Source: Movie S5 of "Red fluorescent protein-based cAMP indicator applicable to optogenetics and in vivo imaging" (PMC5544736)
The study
The authors build a single-wavelength red cAMP sensor from the fluorescent protein mApple and the cAMP-binding domain of mouse Epac1, and test it as purified protein, in cultured cells and in the living mouse brain.

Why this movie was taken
It is the in vivo test. An AAV with the human GFAP promoter expresses the sensor in astrocytes of the primary somatosensory cortex; it is cytosolic and brighter when cAMP rises. About two weeks later the urethane-anaesthetised mouse is imaged by two-photon microscopy (1040 nm) through an acute cranial window, about half covered by a coverslip, the rest left open for drugs. Forskolin (50 µM, activates adenylyl cyclase) plus IBMX (500 µM, blocks phosphodiesterases) is applied topically and washed out, twice; drug times are not marked in the two frames seen. Single greyscale panel. The printed clock runs from 0 to 66 min; time points were acquired every 2 min, each an average of 20 images. No scale bar in these frames.

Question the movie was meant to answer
Does sensor fluorescence in cortical astrocytes change over the recording, and if so when and in which cells?

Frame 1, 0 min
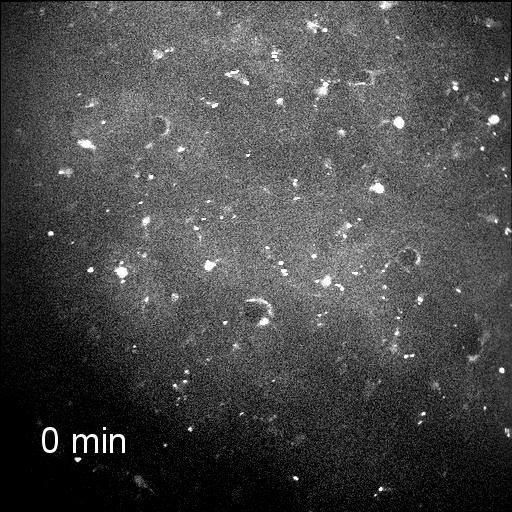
Astrocytes in the somatosensory cortex, filmed here in a living mouse, fill the space between neurons with fine processes and wrap blood vessels with endfeet. Adenylyl cyclases make their cAMP, typically when noradrenaline and other transmitters act on Gs-coupled receptors, and phosphodiesterases break it down. In astrocytes, cAMP is known to promote glycogen breakdown and lactate supply, and to alter gene expression. Pink Flamindo brightens when cAMP binds its Epac1 domain. Forskolin will drive synthesis while IBMX blocks breakdown, bypassing the receptors, so the test is whether the sensor can report a large cAMP rise in vivo and then its reversal on washout.

At 0 min the tissue is presumably at rest, before drug. The sensor gives a weak, diffuse haze, probably from fine processes too small to resolve, with few complete cell bodies evident. Several dark, rounded profiles carry partial bright rims, which may be astrocyte cytoplasm around a nucleus or processes and endfeet bordering an unlabelled soma or small vessel. The compact, very bright spots could be dense cell parts, sensor aggregates or autofluorescent lipofuscin; only responsive ones would report cAMP. Brightness also depends on expression and on uneven illumination or depth, so the dark corner does not mean low cAMP; each cell must be compared with its own baseline.

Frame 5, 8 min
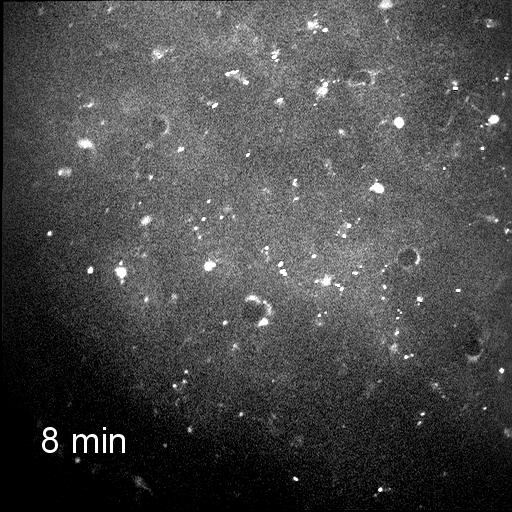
The astrocytes hold a nearly steady cAMP level over these eight minutes: the Pink Flamindo haze from their fine processes neither rises nor falls clearly, and no group of cells lights up. Either the drugs have not yet been applied or they have not yet diffused far enough from the cortical surface to act. At rest, synthesis by adenylyl cyclase and breakdown by phosphodiesterase probably balance, leaving much of the sensor unbound and dim.

The clearest difference is in one astrocytic rim around a dark profile, where a thin arc becomes thicker and beaded from about 4 min. A few other rims and thin processes also sharpen while neighbouring spots fade, so a slight shift of the living brain through the focal plane explains this better than local cAMP signalling, though a small response in that one cell cannot be excluded. The compact bright spots keep their places and stay bright, which gives a usable baseline without obvious bleaching.

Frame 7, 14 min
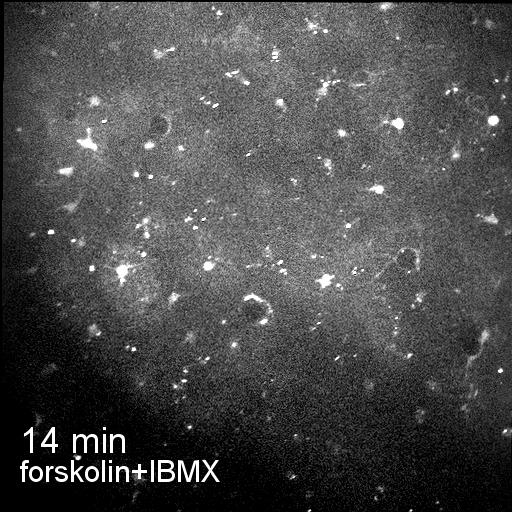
Forskolin and IBMX are now on the cortex, and at least two astrocytes appear to start accumulating cAMP together, as adenylyl cyclase is driven and phosphodiesterases are blocked. The drug label is absent at 10 min, when the cells still look as they did at 8 min, so the earlier steadiness was a pre-drug baseline rather than slow diffusion.

By 14 min, one bright astrocyte shows fine radiating branches and a brighter Pink Flamindo haze beside it. A second astrocyte, farther along the dim border, also gains processes and a brighter surround, and its haze rises just as much, by about 15% in each. Sensor binding cAMP in the fine processes would do this. A few other compact spots gain short processes, so these are probably cell bodies rather than aggregates or lipofuscin. Growth of new branches this fast is unlikely; existing ones are probably becoming visible.

The response is not yet secure: new profiles appear while other spots fade and several rims change outline, so the tissue has shifted in depth, perhaps during drug application. The haze across the far side of the field does not rise.

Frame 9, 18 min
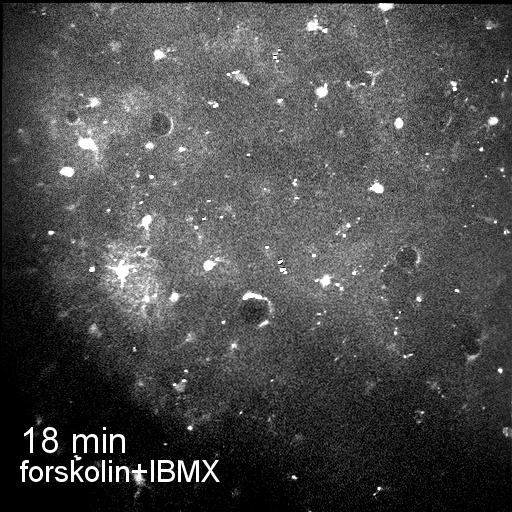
Several neighbouring astrocytes are now accumulating cAMP, with forskolin driving its synthesis and IBMX blocking its breakdown. In the first responder, Pink Flamindo signal climbs through 16 and 18 min to nearly half above its pre-drug level and spreads through a dense, spongy territory, as expected of a cytosolic sensor filling one astrocyte's fine processes. The soma's core is at the display's limit, but its bright outline widens as well. A small bright ring at the territory's edge may be an endfoot around a capillary.

The second astrocyte rises in step, reaching about a third above its own baseline by 16 min. Fainter haze grows beside the neighbouring dark profile and in the tissue between the main territory and the dark edge, so the response covers a band of tissue rather than one cell. The far side of the field does not brighten and dims slightly. Uneven expression, drug access through the partly covered window, or cell sensitivity could set that limit.

Tissue drift continues: a process beside one dark profile disappears and some spots fade, while other rims sharpen. Drift could bring some arbors into focus, but a rise shared by several territories makes a cAMP response more likely than it was at 14 min. Reversal on washout would be the stronger test.

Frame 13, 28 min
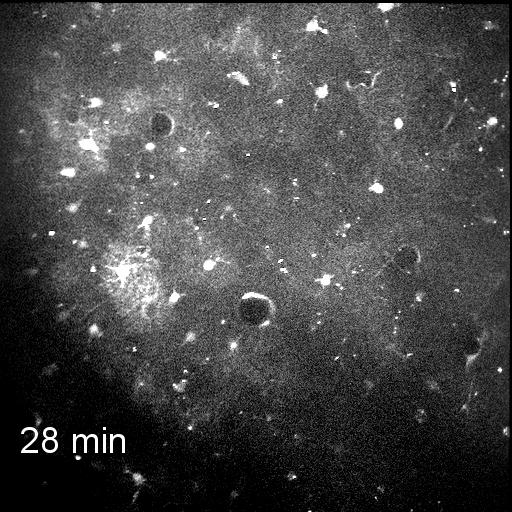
The responding astrocytes hold their cAMP high and have not begun to reverse, although the drug label, still present at 24 min, is gone by 28 min. In the first responder, Pink Flamindo signal is nearly level from 20 to 24 min at about 55% above its pre-drug value, then edges up to about 60% at 28 min. The second astrocyte stays high and peaks with it at about 40%. A lag is expected: forskolin is lipophilic and probably leaves tissue slowly, and cAMP can fall only once IBMX clears enough for phosphodiesterases to work again.

The haze beside the second astrocyte's dark profile strengthens too, while the patch toward the dark edge, which had finished rising by about 20 min, stays raised. These look like weaker members of the same responding band, perhaps with less sensor or poorer drug access. Tissue on the far side of the field keeps dimming slowly, so a general brightening cannot explain the plateau.

Slow drift in depth remains, because the bright rim around the large dark profile becomes more continuous while other rims fade. That profile's dark centre also widens, which may be an endfoot-wrapped vessel dilating, since cAMP is known to relax vascular muscle, or simply a deeper slice through it.

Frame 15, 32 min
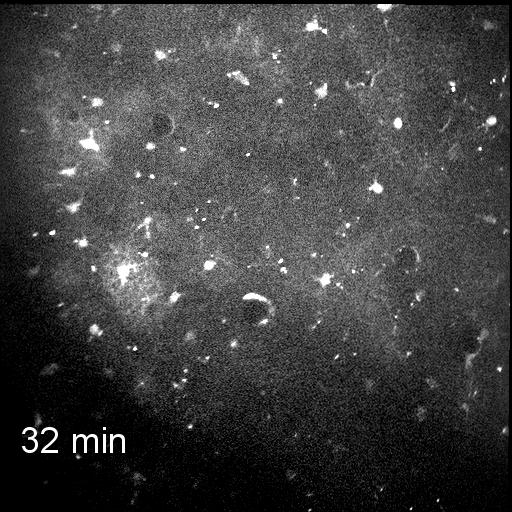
The responding astrocytes are probably now losing cAMP together, as IBMX washes out and phosphodiesterases regain the upper hand over forskolin-driven synthesis. In the first responder, Pink Flamindo signal in the spongy territory dims at 30 min and further by 32 min, giving up about half of its rise, and the bright outline of its soma shrinks. The second astrocyte falls over the same two time points and has also lost about half of its rise. The weaker patches, beside the second astrocyte's dark profile and toward the dark edge, are already back near their pre-drug brightness. They may simply have had less cAMP to clear.

The far side of the field dims only slightly over these minutes, so the larger loss belongs to the cells that had responded. That shared timing fits a fall in cAMP after washout.

Drift is also at work: the large dark profile loses contrast and part of its rim, and some small cells near the dark edge sharpen while others almost vanish. Individual small cell bodies are therefore poor witnesses, and some of the dimming may be loss of focus, but the smooth haze of several territories falls as one. A second drug rise would be the better test.

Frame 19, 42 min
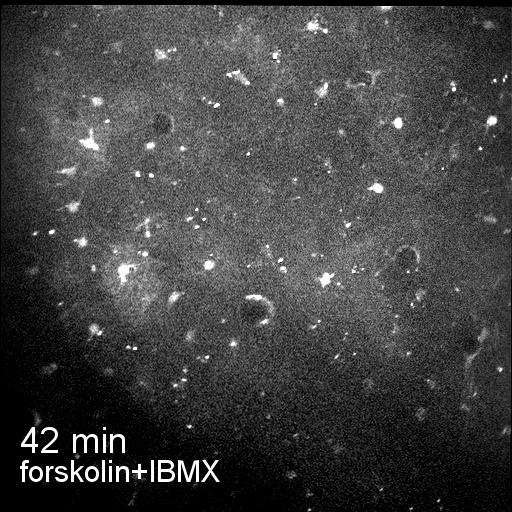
The responding astrocytes finish most of their cAMP decline and then meet the second forskolin + IBMX dose. In the first responder, Pink Flamindo signal keeps falling through 34 and 36 min and slows by 38 min, leaving a faint haze close to its pre-drug brightness where the spongy territory was. The second astrocyte returns to its own starting level over the same minutes. This suggests that phosphodiesterases have largely cleared the extra cAMP. Somata and many compact spots keep their positions while the territories fade, and the far side of the field is almost flat from 32 to 38 min, which makes reversal more convincing than it was at 32 min.

The drug label is back at 42 min, and a second rise is probably just beginning: the main territory, the second astrocyte and the patch toward the dark edge each brighten by roughly 10% over 38 min, while the far side stays the same. The gain is small, as expected if drug has only begun to reach the cells. Several rims and short processes sharpen at the same time, so a shift in focus may contribute; a sustained rise in the same territories would be the real test.

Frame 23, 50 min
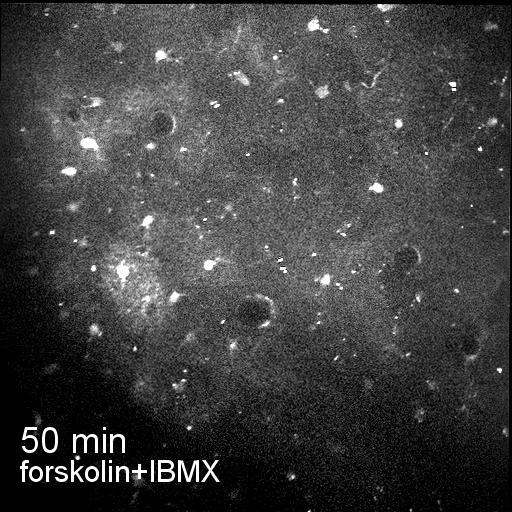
The responding astrocytes accumulate cAMP again under the second forskolin + IBMX dose, so their adenylyl cyclases can still be driven after washout. In the first responder, Pink Flamindo signal rises through the same spongy territory, fastest between 42 and 46 min, and is level from 48 to 50 min. This recovery argues that the earlier fall was largely reversible cAMP loss rather than bleaching or sensor loss.

The second astrocyte, the haze beside its dark profile and the patch toward the dark edge all brighten with it. The same band of tissue therefore responds twice, while the far side of the field does not brighten, so whatever limits the response is stable.

The second rise is smaller: the main territory gains only about half as much as it did under the first dose. Some sensor may have bleached, less drug may have reached the cells, or the first cAMP load may have left cyclase or its regulators less responsive; nothing here separates these.

Focus remains a confound: the large profile's bright rim thins and a process beside another profile disappears, much as happened around the first dose. Yet steady soma positions and gains throughout several territories favour cAMP as the main cause.

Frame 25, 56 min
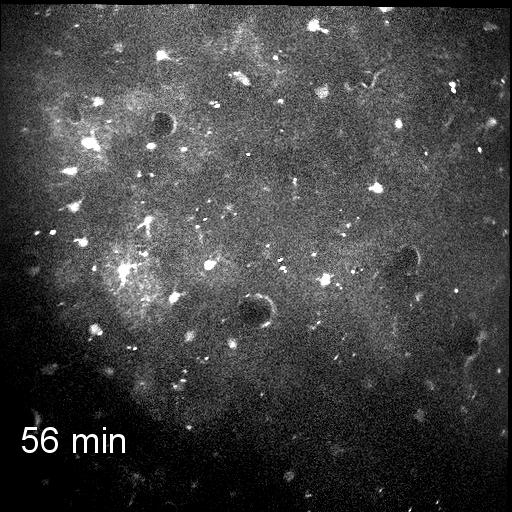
The responding astrocytes still hold their second cAMP rise at 56 min, although the drug label, present at 52 min, is now gone. Pink Flamindo signal in the first responder's spongy territory is as high as at 50 and 52 min, far above the faint haze of 38 min. The second astrocyte and the haze beside its dark profile become brighter than they were at 52 min. As after the first dose, cAMP probably outlasts the label because forskolin and IBMX leave the tissue slowly, so phosphodiesterases have yet to win. The patch toward the dark edge stays raised as well, and a soft halo is clear around a cell body within it.

Between 52 and 56 min, the main soma shows longer branches, several neighbouring cell bodies sharpen or gain processes, and some small spots vanish. Growth is unlikely this fast; a depth shift, perhaps from exchanging the solution, explains these mixed changes better. It could also account for part of the second astrocyte's gain, so the safe reading is a plateau rather than a further rise, with no sign yet of reversal.

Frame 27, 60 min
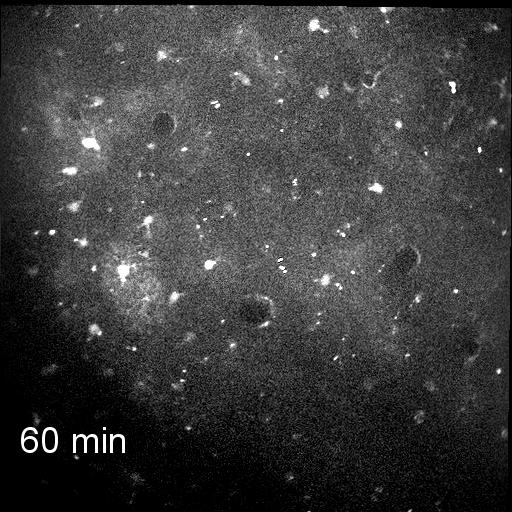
The responding astrocytes are probably losing their second cAMP load, as drug washout lets phosphodiesterases outpace synthesis again. Pink Flamindo signal in the first responder's territory dips by about 5% at 58 min and is about 12% below its 56 min level by 60 min, becoming a smoother haze that still stands above the 38 min trough. The second astrocyte falls in parallel. The weaker patches, beside the second astrocyte's dark profile and toward the dark edge, drop further for their size and have already lost most of their second rise. That matches the first washout, when the weaker areas also cleared before the two strong astrocytes.

The far side of the field loses only about 4% over the same minutes, so most of the fall belongs to the cells that had responded. The main soma stays in place and its bright outline shrinks.

Reversal is not yet complete. The main soma's branches shorten, rims around two dark profiles thin, and several small cell bodies fade, which points to a depth shift that could add to the dimming. A further fall toward the 38 min level would strengthen the case.

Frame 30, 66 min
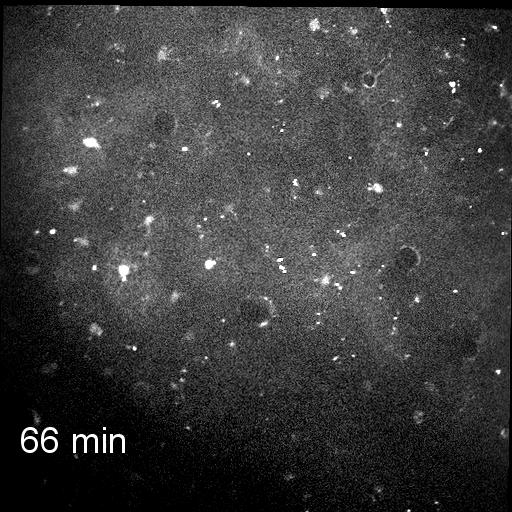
The responding astrocytes have probably cleared most of their second cAMP load by 66 min, as phosphodiesterases recover and forskolin washes out. Pink Flamindo signal in the first responder's territory falls by about a tenth by 62 min and nearly as much again by 64 min, then levels off as a faint haze, slightly below the trough after the first washout. The second astrocyte falls with it, and the bright outlines of both somata shrink. The weaker patches are back to their earlier trough.

A focus shift comes between 62 and 64 min: a small vessel-like ring becomes complete, while several cell bodies blur and the main soma loses its side branches. Defocus may exaggerate that step, but much of the fall came before it. Bleaching is an unlikely main cause, since tissue on the far side of the field is no dimmer at 66 than at 60 min.

Across the movie, two rises and two delayed falls recur in the same group of neighbouring astrocytes, which makes reversible cAMP signalling the best explanation. The response is strong in two astrocytes and weaker in adjoining patches, and it is absent from most of the field, where uneven expression or drug access may limit it.

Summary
Cortical astrocytes make cAMP with adenylyl cyclases and destroy it with phosphodiesterases. Forskolin drives the first and IBMX blocks the second, and Pink Flamindo brightens as cAMP binds it. From 0 to 10 min the sensor haze was steady, as expected if synthesis and breakdown balance. With the drug label on by 14 min, two astrocytes began to brighten together and fainter patches beside them followed by 16–18 min. The strongest, with a spongy territory of fine processes, reached about 55% above its pre-drug level by 22–24 min, and the group stayed high at 28 min, after the label had gone. All dimmed from 30 min and were near their starting levels by 38 min, probably as phosphodiesterases recovered. With the second dose, labelled at 42 min, the same group rose again, about half as far in the main territory, and was still raised at 56 min after the label disappeared. It then dimmed from 58 min to a faint haze by 64–66 min. Most of the field never brightened. Tissue drift in depth altered many rims and small cell bodies throughout.

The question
Answered for when, partly for which cells. Sensor fluorescence rises from 14 min, falls from 30 to 38 min, rises again from 42 to 48 min and falls from 58 to 64 min. Comparing 10, 24, 38, 48 and 66 min shows this best. Two astrocytes respond strongly, and weaker haze rises and falls with them beside one dark profile and toward the dark edge; together they cover up to about a fifth of the field. The rest, although it holds many labelled profiles, shows no such cycle. Repetition in the same places, with the far side not brightening, makes reversible cAMP change the best explanation and general brightening or bleaching an unlikely one. Focus shifts accompany solution changes and the last falls, soma cores are at the display limit, the far side dims slowly after 10 min, and there is no vehicle control or cAMP-insensitive reference, so true amplitude and the exact number of responding cells remain open.

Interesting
First, the response fills one connected part of the field twice and stops short of the rest. Drug entering through the open part of the window is one guess; uneven expression or cyclase and phosphodiesterase levels are others. Spread of cAMP between cells is also possible, since connexin 43, an astrocyte connexin, passes cAMP as hemichannels in cultured cells (PMC3674318). In awake mice, astrocyte cAMP responses to noradrenaline varied between cells without tracking basal sensor brightness (PMC6981284). The regional limit is fairly certain, its cause is not. Mapping a dye in the drug solution, a cAMP-insensitive sensor with a second-colour reference, and gap junction block would test it.

Second, the signal outlasts the drug label by several minutes both times, and the second rise is smaller. Slow forskolin and IBMX clearance probably explains the lag, but slow hydrolysis or sensor unbinding could contribute; bleaching, drift, weaker drug delivery or reduced responsiveness could explain the smaller rise. Confidence is moderate. Washing out a Gs agonist or photoactivated cyclase stimulus, and a longer rest between doses, would separate them.

Third, the large dark profile's centre widens by roughly 40–50% under each dose and narrows again between and afterwards, and other dark profiles darken too. If it is a vessel wrapped by endfeet, it may dilate, as cAMP relaxes vascular muscle; it may instead be a neuronal soma, or the tissue may shift with each application. Confidence is low. A vascular dye, a neuronal label and z-stacks with vehicle would distinguish these.

